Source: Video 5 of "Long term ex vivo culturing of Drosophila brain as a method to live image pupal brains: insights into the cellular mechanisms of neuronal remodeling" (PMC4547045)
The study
The authors dissect brains from early Drosophila pupae, keep them in culture medium containing ecdysone, and film mushroom body γ neurons, which remodel during metamorphosis.

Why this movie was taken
It is part of a test of whether two fluorescent proteins can be filmed together with a two-photon microscope, using one excitation wavelength (910 nm) for both. The γ neuron driver 201Y-Gal4 expresses two membrane-bound markers in the same cells: mCD4-Tomato (red, left panel) and mCD8-GFP (green, right panel). No other genetic manipulation is listed. The brain was dissected at 7 h after puparium formation (APF) and imaged for about 17 h, one z-stack every 15 min; each frame is a z-projection. The movie opens with a title card; the printed clock gives hours:minutes in culture and reads 16:15 in the last frame. No scale bar is shown.

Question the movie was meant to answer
How do the red and green membrane signals compare in showing the neurons over a long imaging session, and does either change with time?

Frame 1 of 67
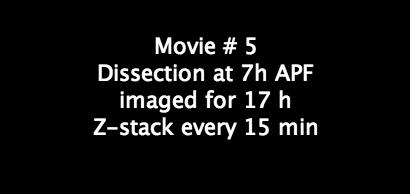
The mushroom body γ neurons to be filmed should be entering developmental pruning, but this frame is only a title card, so their actual state cannot yet be judged. Each γ neuron has a cell body in the posterior cortex, dendrites in the calyx, and an axon that runs through the peduncle and, in the larva, splits into a dorsal and a medial branch. In intact pupae, ecdysone acting through the receptor EcR-B1 makes these neurons dismantle their dendrites and both axon branches back to the peduncle, largely by about 18 h APF. Glia clear the fragments, and the axons later regrow medially to form the adult γ lobe.

The card gives dissection at 7 h APF and 17 h of imaging, so the recording would span pruning up to about 24 h APF if the cultured brain keeps pace with the animal.

201Y-Gal4 drives mCD4-Tomato and mCD8-GFP in the same membranes, so a real change in neuronal shape should appear in both. A change in only one would instead point to differences in synthesis, maturation, trafficking, breakdown or bleaching. For example, GFP dims in acidic lysosomes, where many red proteins persist.

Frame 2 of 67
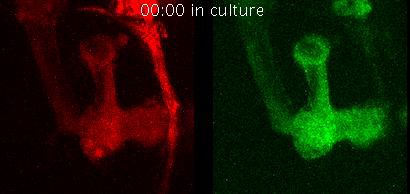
The γ neurons still hold their larval axon layout as culture begins. Their axons descend in the peduncle to the heel, then fill a dorsal and a medial lobe. mCD8-GFP shows smooth, continuous lobes with no gaps or obvious fragments. mCD4-Tomato does too, except for a few round spots at the heel's lower edge that have no GFP partner, so some membrane may already be in compartments that favour Tomato. In intact pupae, axon breakup is first seen at about 4 to 6 h APF (PMC9984194, PMC3897647), so at 7 h it could be starting without yet breaking the outline.

The dorsal lobe tip forms a ring around a dimmer core, probably because γ axons wrap α′/β′ axons that 201Y does not label.

mCD8-GFP outlines the lobes with better contrast, whereas the Tomato channel is dominated by a strand crossing the medial lobe tip that is nearly absent from the GFP channel. A γ axon tract should carry both markers, so the strand is more likely autofluorescent trachea or other tissue, or cells expressing a separate red transgene marker. It should not be read as neuronal growth.

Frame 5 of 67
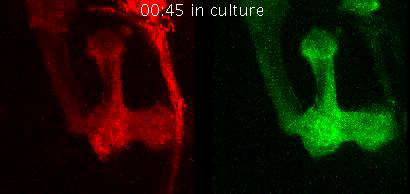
The γ axons show no sign of breaking up over the first 45 minutes, nominally reaching about 7 h 45 min APF. The peduncle, heel and both lobes stay continuous in mCD8-GFP and mCD4-Tomato, and both branches keep their signal. The one change is in the heel, where the Tomato spots at the lower edge sharpen and a few more appear, still without GFP partners. Since breakup can already be detected in intact pupae by about 6 h APF (PMC3897647), the brain may be slightly behind or simply at the start; 45 minutes is too short to tell.

The ring at the dorsal lobe tip gives way to a more filled cap in GFP, while the stalk beneath it stays intact. The whole mushroom body shifts together with its neighbours, so the brain has probably settled or tilted, changing how the tip projects, rather than γ axons invading the core.

The Tomato-channel strand moves with the lobes, so it is probably attached tissue. A faint counterpart in the GFP channel makes broad autofluorescence or spectral overlap somewhat more likely than a purely red marker.

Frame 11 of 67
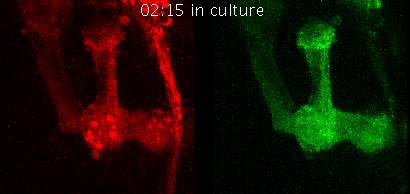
The lobes are gaining compartments that hold Tomato but little GFP, while the γ axons remain continuous. The round Tomato spots that began at the heel's lower edge multiply through the heel, then appear in the medial lobe tip from about 1 h 30 min. mCD8-GFP is no brighter at the heel spots than around them, so these are unlikely to be swollen axons, which should carry both markers.

They are probably acidic endosomes or lysosomes, where GFP is quenched and Tomato persists. In intact pupae astrocytes enter both lobes by 6 h APF and engulf axon material, but much less in the peduncle (PMC3897647), so spots that start in the heel could as well lie inside the γ neurons as in glia. Tomato aggregates or autofluorescent cells also remain possible.

The first hint of axon loss is in the medial lobe's neck, where GFP falls by roughly a quarter by 2 h 15 min, about twice the fall in the heel, with little change in Tomato. The dorsal stalk keeps its GFP. The dorsal branch also lengthens in projection by about 10% as its dim core reappears, so the mushroom body is probably tilting or spreading.

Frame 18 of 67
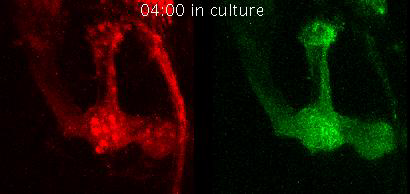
The γ neurons are now probably losing axon membrane from both branches, and the medial one leads. In mCD8-GFP the medial lobe's neck has fallen to about half its starting signal by 4 h and the dorsal stalk to about 60%, while the heel keeps close to 90%. Tomato totals in both shafts have hardly changed, so part of this early loss may be GFP-specific, through quenching or fading, rather than axons already gone.

The heel's Tomato spots enlarge and crowd into clusters by about 3 h 30 min. Coarse clumps also become clear at the dorsal tip, where GFP partly matches them, and by 4 h Tomato beads the stalk without matching GFP. This suggests membrane moving into acidic compartments in the heel and stalk, in glia or in the γ neurons themselves, with fragments or swellings that still hold GFP at the tip. The heel clusters could reflect fusing compartments or simply more spots overlapping in projection.

In GFP the stalk slims to a bright medial strand with a fainter lateral edge. It is also about a fifth longer in projection than at the start, so tilt or stretching explains some of the slimming. Nominal age is 11 h APF, when breakup is already under way in intact pupae. The peduncle and both lobes remain connected, so any loss is partial.

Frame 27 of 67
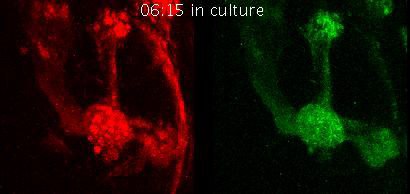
The γ neurons are now probably dismantling both axon branches while sparing the peduncle. In mCD8-GFP the dorsal stalk and the medial neck have each dropped to about 30% of their starting signal by 6 h, against about three quarters for the heel, leaving the medial tip as a rounder body on a faint band. From about 5 h mCD4-Tomato weakens too, by roughly a quarter to a third in both shafts, which argues against GFP quenching alone. Tilt is a weaker explanation now that the branches are hardly lengthening in projection yet keep thinning while the peduncle stays broad.

The dorsal tip turns from a fairly even cap into coarse clumps, the brightest of which appear in both markers, and some bright points along the stalk now do as well. These could be swollen or fragmented axons not yet acidified, whereas the heel's Tomato spots, now densely packed, still lack clear GFP partners and fit degradative compartments.

No complete gap is visible, so some axons probably still span each branch. At a nominal 13 h 15 min APF, partial loss agrees with pruning in intact pupae, suggesting that the program continues in culture.

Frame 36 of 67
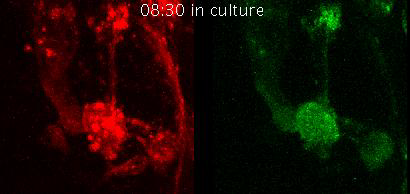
The γ neurons have now probably severed most axons in both branches, stranding the distal ends. By 8 h 30 min the medial neck holds about 16% of its starting mCD8-GFP and the dorsal stalk about 12%, leaving the medial tip as a dimming round island and the stalk as a faint thread. Heel and lower peduncle GFP have fallen by only a little over a third, so general fading cannot explain the loss in the shafts. Tomato in those spared regions has not fallen, so their GFP decline is marker-specific rather than axon loss. The thread could be late-pruning γ axons or, probably less likely this early, young α/β axons, some of which 201Y labels later.

In mCD4-Tomato the medial neck breaks into beads from about 6 h 45 min, and heel spots stand out as large, separate bodies along its lower edge, still without GFP partners. The dorsal tip shrinks into fewer clumps but stays bright in both markers, suggesting that much of its membrane is not yet acidified. Shaft loss thus outpaces tip clearance at a nominal 15 h 30 min APF.

Tomato-rich spots also gather around the upper peduncle, one of them bright in GFP; the frames do not show whether they lie in γ neurons, glia or other cells.

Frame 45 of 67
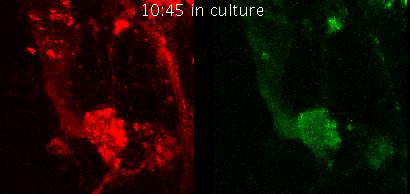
The γ neurons have now lost nearly all of both axon branches, and clearance is catching up with the severed tips. In mCD8-GFP the last dorsal thread fades gradually, becoming barely detectable by about 10 h 15 min, while mCD4-Tomato leaves only a faint, dotted trace. This favours late-pruning γ axons over young α/β axons, which should persist.

The medial tip dims and turns ragged in GFP while its Tomato signal resolves into scattered spots, probably as fragments enter acidic compartments in glia or neurons. The dorsal tip shrinks to a small clump still bright in both markers, so some of its membrane apparently remains unacidified. The heel's medial face, where the medial branch left, also carries clumps bright in both markers, probably axon stumps or fragments.

The peduncle and heel persist, arguing against cell death. Their GFP keeps fading while peduncle Tomato holds steady, so the GFP loss there is not axon loss. Tomato-rich spots around the upper peduncle roughly double in number. At a nominal 17 h 45 min APF, branch loss nearly matches pruning in intact pupae. The Tomato-rich strand below the heel is probably shifting non-neuronal tissue, not regrowth.

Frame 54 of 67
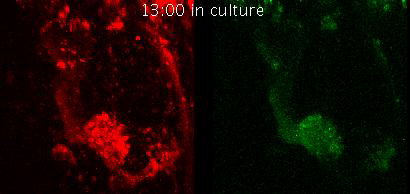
The γ neurons have finished the visible phase of axon removal, and the remaining debris is being degraded. The dorsal tip, the last large clump bright in both markers, loses about half its mCD8-GFP between about 10 h 45 min and 11 h 30 min and most of it by 12 h 15 min, but keeps strong Tomato. This abrupt divergence probably marks its delayed entry into acidic compartments, with the red protein outlasting the axon membrane. A small fragment between heel and medial tip, seen in both markers, also disappears from GFP by 12 h 45 min, and the last Tomato beads bridging the medial neck largely go with it. The medial tip remains as a faint GFP patch, so clearance is incomplete at a nominal 20 h APF, slightly behind intact pupae.

The peduncle and heel keep fading in GFP, but Tomato in the lower peduncle changes little, so the axons there are probably intact and the GFP is bleaching, turning over or being expressed less. Some of the slower GFP loss at the medial tip may be nonspecific too. Tomato-rich spots now ring the upper peduncle.

The Tomato curve reaching from the heel's underside toward the medial tip has only a trace of GFP, much like the strand crossing that tip, so it is probably shifting non-neuronal tissue. No axon regrowth is visible.

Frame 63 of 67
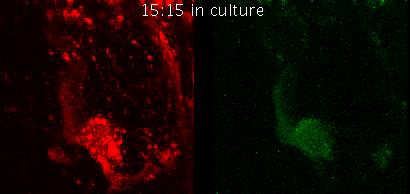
The γ neurons appear to be in a pause between pruning and regrowth, holding their spared axon core while the last severed membrane is broken down. The dorsal tip's remaining mCD8-GFP fades almost to background by 15 h 15 min, and its Tomato now falls by nearly half as well. The medial tip shrinks to a small GFP remnant as its Tomato spots thin out. Falling Tomato at the tips, steeper than in the heel, suggests that degradation is now consuming even the more resistant protein, although bleaching or tilt may contribute.

The heel stays compact and sends out no process. At a nominal 22 h 15 min APF this is not late, since in intact pupae γ axons start to regrow at about 24 h APF (PMC3897647). The upper peduncle loses more GFP than the lower part, which stays visible in both markers but now dims in Tomato too, so tilt or lower signal is likelier than axon retraction.

Small Tomato-only spots become more noticeable between the lobes' former territories. They may be debris-laden glia or autofluorescent granules; the frames cannot show whether they came from the lobes.

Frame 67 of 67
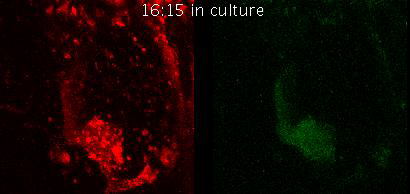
The γ neurons end the recording pruned to the peduncle and heel, with no visible medial regrowth. At a nominal 23 h 15 min APF, regrowth is only about to begin in intact pupae, so the movie stops too early to tell a normal pause from a delay or a failure in culture. The heel's mCD8-GFP keeps its size and outline while it dims and sends out no process, so nothing suggests new growth.

Degradation is slow now: the heel keeps its Tomato spots, and both tips still hold a faint GFP remnant, the dorsal one barely above background. The Tomato curve loses its bright link to the heel and brightens toward the medial tip with almost no GFP counterpart, again favouring shifting non-neuronal tissue.

Over the session, GFP has traced intact axon membrane more cleanly but faded to about a third even in the spared heel, while Tomato has increasingly marked persistent puncta. Acidic quenching of GFP is a good explanation for the Tomato-only spots, but not by itself for the fading of intact peduncle axons, which kept their Tomato for most of the session; bleaching, turnover or lower expression probably adds to it. No lysosomal or glial marker tests this.

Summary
Mushroom body γ neurons remodel at metamorphosis: ecdysone, through EcR-B1, triggers removal of both larval axon branches back to the peduncle, and glia clear the fragments. At 0:00 (nominally 7 h APF) the peduncle, heel and both lobes are continuous, with a few Tomato spots lacking GFP partners at the heel's lower edge. These multiply through the heel over the next 2 h and reach the medial tip by 1:30. In GFP the medial neck begins to fade by about 2 h and is at half its starting signal by 4 h, when the dorsal stalk is at about 60%; both are near 30% by 6 h. Tomato in the shafts weakens only from about 5 h. By 8:30 the medial neck is almost gone in GFP, leaving its tip stranded, and the last dorsal thread is barely detectable by 10:15. The dorsal tip stays bright until about 10:45, then loses most GFP by 12:15, while the medial tip dims more gradually. At 16:15 the heel and lower peduncle remain, with faint GFP remnants at the tips and no regrowth, which in intact pupae starts at about 24 h APF (PMC3897647). Pruning therefore proceeds in culture near its normal schedule; glial clearance is inferred, since glia are unlabelled.

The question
Both markers can be followed for 16 h at one wavelength, and they diverge. mCD8-GFP outlines axons with less competing signal and follows thinning and loss of the shafts, but fades in spared regions too: the heel falls to about 60% by 8:30 and 30% by the end. mCD4-Tomato shows the shafts, stays level in the lower peduncle until about 12:45, rises by about 45% in the heel by 6 h before slowly declining, and increasingly marks bright puncta, alongside a strand with little GFP. GFP is thus the better guide to axon outline, Tomato the steadier signal in spared axons and the marker of probable degradative compartments. The GFP loss in intact peduncle axons shows that acidic compartments are not the whole cause. Bleaching, protein turnover, expression changes, Tomato aggregation and different CD4 and CD8 trafficking are not separated here. In another brain of the study, filmed at the same interval and not pruning (Video 4), the signal barely fell by 8:30, but its settings are not given.

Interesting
1. Tomato-only spots are present in the heel from the first frame and fill it before the shafts visibly thin, although the heel survives. Membrane turnover by endocytosis or glial engulfment may therefore precede breakup and extend into spared axon regions. In fixed brains astrocytes engulf less in the peduncle than in the lobes (PMC3897647), so the neurons themselves are a real candidate. The timing is clear, the compartment uncertain. Test with LysoTracker plus a glial membrane marker, and by blocking endocytosis in γ neurons or removing Draper from glia.

2. Both shafts disappear before their tips, the medial neck fades in GFP ahead of the dorsal stalk, and the dorsal tip stays bright in both markers after its stalk has nearly gone. Shafts may be more vulnerable, or the dense tip harder for glia to reach. The dorsal branch also lengthens in projection by about a fifth in the first 4 h, so tilt or stretching dilutes some early shaft signal. I am fairly sure of the shaft-before-tip order, less of medial-first, not of the reason. Test with single-cell clones, microtubule markers and labelled glia.

3. Tomato-rich spots collect around the upper peduncle from about 5 h, roughly 15 by 11 h, and late Tomato-only spots scatter between the former lobes (frames 63 and 67). Glia may carry debris away, or these may be autofluorescent granules. I am unsure. Test with brains lacking Tomato, photoconverted axon membrane, and pruning blocked by dominant-negative EcR.

